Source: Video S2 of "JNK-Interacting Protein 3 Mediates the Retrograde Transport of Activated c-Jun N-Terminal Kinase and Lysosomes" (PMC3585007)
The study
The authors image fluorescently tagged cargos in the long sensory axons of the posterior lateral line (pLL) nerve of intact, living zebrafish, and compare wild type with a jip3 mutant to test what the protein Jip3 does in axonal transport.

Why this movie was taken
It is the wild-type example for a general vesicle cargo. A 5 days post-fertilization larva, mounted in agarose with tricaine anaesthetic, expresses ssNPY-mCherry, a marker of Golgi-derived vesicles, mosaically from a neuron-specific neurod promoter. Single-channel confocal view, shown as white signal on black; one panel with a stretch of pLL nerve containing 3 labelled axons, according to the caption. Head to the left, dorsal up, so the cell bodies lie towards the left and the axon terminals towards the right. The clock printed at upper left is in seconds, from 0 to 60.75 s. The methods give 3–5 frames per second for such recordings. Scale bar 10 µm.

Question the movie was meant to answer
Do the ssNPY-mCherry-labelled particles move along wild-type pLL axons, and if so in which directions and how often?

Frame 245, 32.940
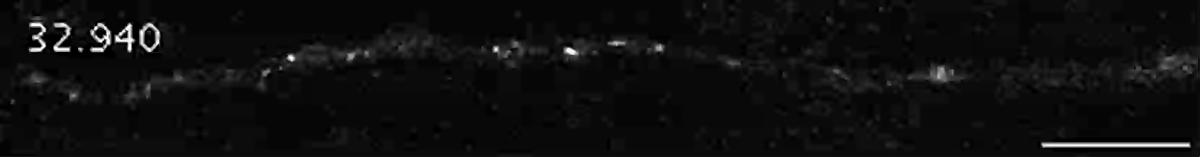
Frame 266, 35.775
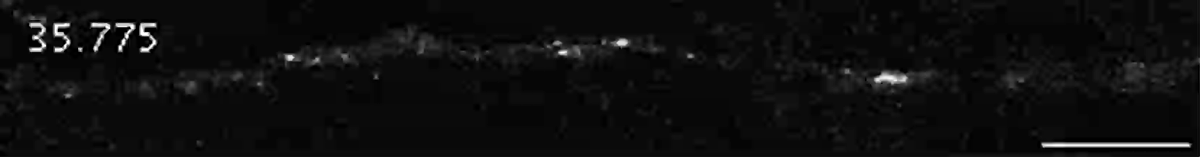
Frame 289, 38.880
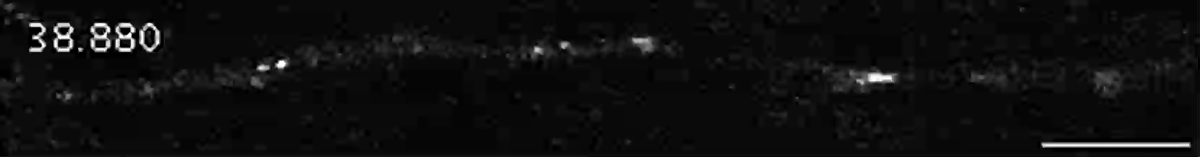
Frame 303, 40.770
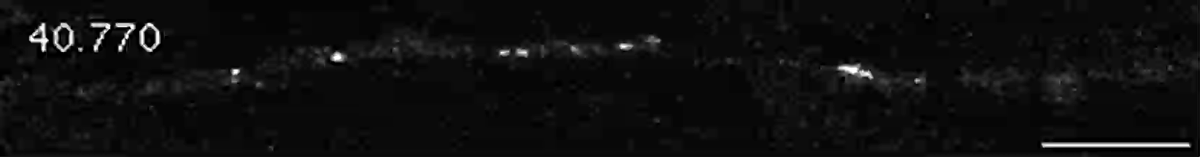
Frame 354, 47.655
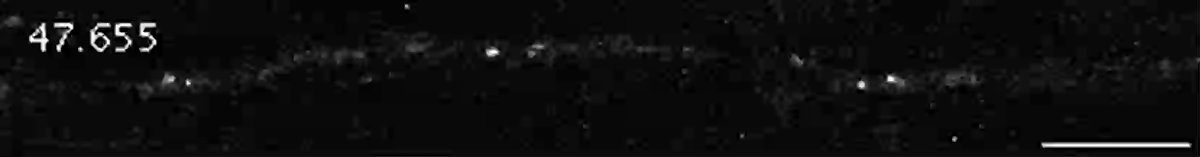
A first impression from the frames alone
A return load about 2 µm long travels, parks for almost three seconds and bends as one unit. Seen: a diffuse patch moving toward the cell bodies sharpens by 34-36 s into a bright streak about 2 µm long. It keeps that length while running, while parked (about 36-39 s) and after restarting. At about 0.135 s per frame and 2 µm/s or less, motion blur adds only about 0.3 µm, and the length persists at rest. When it restarts (frames 296-303) it looks kinked, with two segments joined at a narrow or stepped point, and it is straight again by frame 309. Known: dense-core or secretory vesicles are below the resolution limit, and mCherry is fairly resistant to acid and proteases, so it can persist in degradative compartments. Inference: the load could be a flexible tubule, an elongated late endosome, lysosome or amphisome that has collected the reporter, or a tethered vesicle convoy. If so, part of the return signal is not simply a Golgi-derived vesicle coming back. The kink favours either a flexible tube following the nerve's bend or two linked units.

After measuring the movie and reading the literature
A 2-micrometre rod travels home along an axon
In one movie of a living fish nerve, one of about 20 measured cargo traces is a rod about 2 µm long that runs, parks and runs again towards the cell body without changing length, but what kind of structure it is remains untested.

The identity of this load is untested: no file here carries ssNPY with a lysosome marker, and nothing resolves below about half a micrometre. What can be measured is its shape and behaviour.

Most ssNPY-mCherry cargo in this nerve appears as dots. One returning load does not. Its width is about 2.1 µm in every measured frame of two windows, whereas none of 19 other trace segments has a median above 1.5 µm. Equally bright spots measure 0.64 µm, and the rod keeps its length while parked for about three seconds. The first reader's observation is confirmed, for one load in one larva.

It probably has a longer history. It enters out of focus near frame 100, fades at the dim gap near frame 330, and a wide band crosses the gap and sharpens into a 2.05 µm rod at frames 413-451. Identity across the gap is inferred.

The kink says less than claimed. The rod slides over a step fixed in place, and an anterograde spot crosses it exactly when it looks two-part. A flexible body following its path is enough.

One organelle or several? The averaged profile is flat, which excludes two or three equal vesicles, but four packed at half a micrometre would look the same and would also explain a signal of 3-5 spots. Two real pairs in the movie stay resolved; one of them keeps its spacing, so constant length is not proof of unity. The two ends do not move together consistently beyond noise, and the later window retains some internal pattern. A single elongated organelle is favoured, not shown.

A lysosomal origin is plausible. The source paper, asking what the returning mCherry cargo is, found lysosomes building up in mutant terminals. Its Lamp1 movie S4 contains a streak lengthening to 6-8 µm towards the cell body. But that streak lengthens while this rod does not, ages differ, and spreading of the marker in membrane was not excluded. A second Lamp1 movie, S10, showed no travelling rod, though it is coarse. The mutant ssNPY movie showed none, with little traffic.

The paper plots this load as the thickest trace in Figure S2D without comment, and Figure 2I plots a wedge like the S4 streak. What is left as new is the measurement: a cargo of unusual, constant length carrying several spots' worth of signal. I found no paper describing it in the limited title and abstract searches and passages read. It is a modest lead, worth one two-colour experiment.

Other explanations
Packed or tethered vesicle convoy (about 0.22): a simulation of four spots at 0.5 µm spacing gives 2% contrast, as flat as the rod; two or three spots give 88% and 18% and are excluded for equally bright spots. Signal of 3-5 spots fits such a convoy equally well. Against: no lasting internal peaks beyond 2-3 frames in window A (lag-3 correlation 0.01), though window B keeps 0.25 at lag 3, which partly favours internal structure. Mitochondrion (about 0.05): size would fit; a secretory reporter should not label it; untested. ER-derived fragment (about 0.05): untested. Chance overlap (about 0.02): run, stop and restart are shared. Motion blur, clipping or defocus (about 0.01): length is the same at rest and equally bright spots are short.

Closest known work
Nearest, opened: PMC3585007, the source; the same load is plotted in S2D and lysosomes are proposed among the retrograde mCherry cargo; what is left is its measured length, its constancy through a stop, and its contrast with 19 other traces. PMC9718525 (opened passages): NPY, LAMP1 and RAB7 organelles in mouse axons in vivo; similar NPY return speed (1.07-1.11 µm/s); no rod described in the passages read. PMC12772503 (opened passages): Drosophila dense-core vesicles returned by Syd/JIP3 and dynein; same pathway, no 2 µm rod in passages read. PMC7896009 and PMC5413347 (opened passages): retrograde mitochondria in this nerve; no length found to test that rival. PMC8302662, PMC5811214, PMC6884526 (abstract only): axonal lysosomes, multivesicular bodies, amphisomes. Tubular lysosomes in general are established knowledge, not something I found by search.

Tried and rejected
First crop missed the nerve. First kymograph missed the later appearance; redone. End-displacement correlation as a rigidity test: 0.47 and -0.09, failed. Shared-path proof of the bend: partial only. First S3/S1 blob lists included printed text; S3 redone. S4 summed-signal and front-position test, to tell a growing tubule from spreading membrane label: inconclusive because other particles cross and the front estimate jumps by up to 80 px. S10 as a second Lamp1 test: no travelling rod, but too coarse to exclude one. One search refused at the limit.

